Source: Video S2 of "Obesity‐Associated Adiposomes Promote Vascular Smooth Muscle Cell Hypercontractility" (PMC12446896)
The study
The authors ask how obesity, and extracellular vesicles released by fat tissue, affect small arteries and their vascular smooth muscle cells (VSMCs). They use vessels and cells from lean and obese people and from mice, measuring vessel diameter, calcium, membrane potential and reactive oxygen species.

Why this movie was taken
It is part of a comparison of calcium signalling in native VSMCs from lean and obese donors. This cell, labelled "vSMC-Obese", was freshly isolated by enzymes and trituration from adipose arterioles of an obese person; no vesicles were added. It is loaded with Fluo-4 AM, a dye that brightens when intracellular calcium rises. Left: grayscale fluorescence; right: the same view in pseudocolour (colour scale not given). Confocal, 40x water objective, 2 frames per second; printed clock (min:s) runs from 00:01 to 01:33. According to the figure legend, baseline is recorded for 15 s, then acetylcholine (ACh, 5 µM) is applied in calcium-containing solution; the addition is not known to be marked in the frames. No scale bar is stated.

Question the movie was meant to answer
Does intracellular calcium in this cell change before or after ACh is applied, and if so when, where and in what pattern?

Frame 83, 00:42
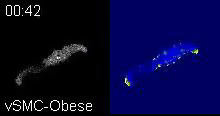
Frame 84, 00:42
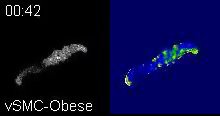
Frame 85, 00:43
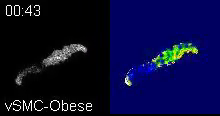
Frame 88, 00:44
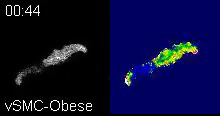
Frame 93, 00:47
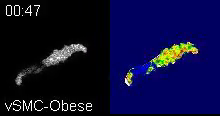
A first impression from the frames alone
Calcium rises almost together along the cell after a long delay, with no resolved starting site. Seen: the cell is quiet at 00:40. Grayscale Fluo-4 then rises in every part within about a frame, and roughly doubles by 00:44. Known: muscarinic IP3 release in smooth muscle often starts at one site and travels as a wave. Inference: near-synchrony fits a drive shared by the whole membrane, such as depolarisation with voltage-gated entry, or IP3 made all along the cell. Onset is about 26 s after ACh was due, long for direct Gq signalling unless ACh arrived late. A gradual depolarisation crossing a threshold would give both the silence and the abrupt common onset. About 2 s of apparent frame blending could hide a fast wave, and a light or focus change is not excluded.

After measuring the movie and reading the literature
Calcium rises along whole cell almost at once
In one artery muscle cell from an obese donor, the calcium dye roughly doubled along the whole cell with less than a second between its parts, about 26 seconds after the drug was due, then rose once more and stayed high, but nothing in the recording shows what drove it.

No test of cause exists for this cell: no vehicle, blocker, zero-calcium, voltage or reference-dye recording. What follows is one cell and one event.

The cell is dim until about 41 s, then brightens along its entire length. Mean Fluo-4 signal doubles between frames 80 and 87, pauses about 2 s, rises again at frames 91-95 and then stays near 2.3-2.7 times its pre-jump level. The first reader saw the first rise correctly and did not mention the second. 'Quiet' needs qualifying: the thin arm and neck brightened locally by up to about 45% at 22-28 s.

Is the rise together? Half-rise times of eight segments span 0.93 frame, about half a second. The movie is a 2 s running average, so I simulated waves through that blur. Fronts taking a second or longer would have shown and are excluded. A front of a quarter to half a second is not, and the thick part beside the neck leads by 0.4-0.9 frame, about 2.3 SD, picked afterwards. 'No resolved starting site' stands; 'no starting site' does not.

Is it calcium? Probably. The noise slope did not change, as it would for detector gain, and the body did not brighten in proportion pixel by pixel, as laser power would require. But the arm's regression went the other way, and texture leaves room for a small focus change. The thapsigargin sister cell jumps up nearly multiplicatively, then drops 22% in effectively one raw frame. Calcium is not expected to clear that fast, so some native recordings may contain instrument or focus steps.

What drives it is untested. Membrane-wide entry fits, and the authors infer influx because thapsigargin did not abolish the response. Voltage-gated entry is one candidate; they leave the channel unidentified. Store waves are cited at 2-30 um/s, but without a stated scale this helps only if the path exceeds 30 um. The delay says little: addition is unmarked and cells were washed into calcium-free buffer, so late arrival of drug or calcium would do.

The paper displays this cell bright at 60 and 90 s in Fig. 4C and calls the responses 'waves'. Its Fig. 4F trace returns to baseline with a nearly flat left tip; in the movie the left tip rises most and stays up. That mismatch deserves a question to the authors.

Uniform rises in depolarised arterial myocytes are known. What is left as new is a single human cell, so I score it low.

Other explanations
(1) Late arrival of ACh and/or Ca (explains the delay, compatible with any source; about 60% for the delay). For: addition unmarked; cells washed into Ca-free buffer; onsets differ, about 27, 41 and 44 s; specks drift in frames 60-84. Against: masked speck counts are not raised at onset (0 at frames 81-100; most, 13, at frames 111-115). (2) IP3 made along the membrane or a fast centre-out release wave, about 25%. For: Gq agonist; body by the neck leads 0.4-0.9 frame; blending. Against: fronts of 1 s or more excluded; authors' thapsigargin result. (3) Laser, gain or focus step, about 25%. For: S3 falls 104 to 81 in four near-equal decrements then stops, one raw-frame step after blending, nearly multiplicative up (slope 1.45, ratio 1.52) and down (0.80, 0.776); S3 debris brightened as that cell rose; separate fragments in S1 brightened with its step, one 66 to 87; arm regression and texture results in S2 listed above. Against: in S2, noise slope, body regression, slower 1.5 s underlying rise and two stages; in S3, debris peak did not clearly fall with the cell. (4) Membrane damage with Ca leak, about 5%: sustained plateau in an enzyme-isolated cell; but signal is kept for 45 s.

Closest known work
Nearest opened: PMC8804533 (passages): Fluo-4 confocal of sheep basilar myocytes with 30 mM K, oscillations 'spreading relatively uniformly through the myocytes and lasting between 4 and 40 s'. Same: uniform whole-cell rise in arterial myocytes. Different: in situ, K-depolarised, transient, sheep. Left as new: one isolated human obese adipose-arteriole cell, after ACh, with two stages and a plateau over 45 s. PMC12446896 (source, opened): displays the same rise, infers influx, no spatial timing. PMC3567057 (passages): agonist waves from a site, cites 2-30 um/s; differs in having a front. PMC6169741 (passages): nifedipine-sensitive Ca action potentials conducted at about 2.6 mm/s in artery with TEA and BayK 8644. PMC4978975 (passages): depolarisation-driven ultrafast intercellular wave, model about 333 cells/s. PMC2638024 (abstract only): sparks sum to global signals.

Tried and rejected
Rejected for S2: detector gain; drift or body contraction; saturation; fronts of 1 s or more. Disfavoured, not excluded: pure laser scaling (body against, arm opposite sign); small focus change. My first draft said end-to-end fronts over 0.5 s were excluded: withdrawn, since a 1-frame simulation (0.98±0.34) is within 1.4 SD of the observed magnitude 0.52. First far-background mask included the arm, redone in a check. First wave simulation failed, redone in a check. S3 debris as a light reference: inconclusive. Pseudocolour tips-first impression not used; ratio display unreliable at edges.

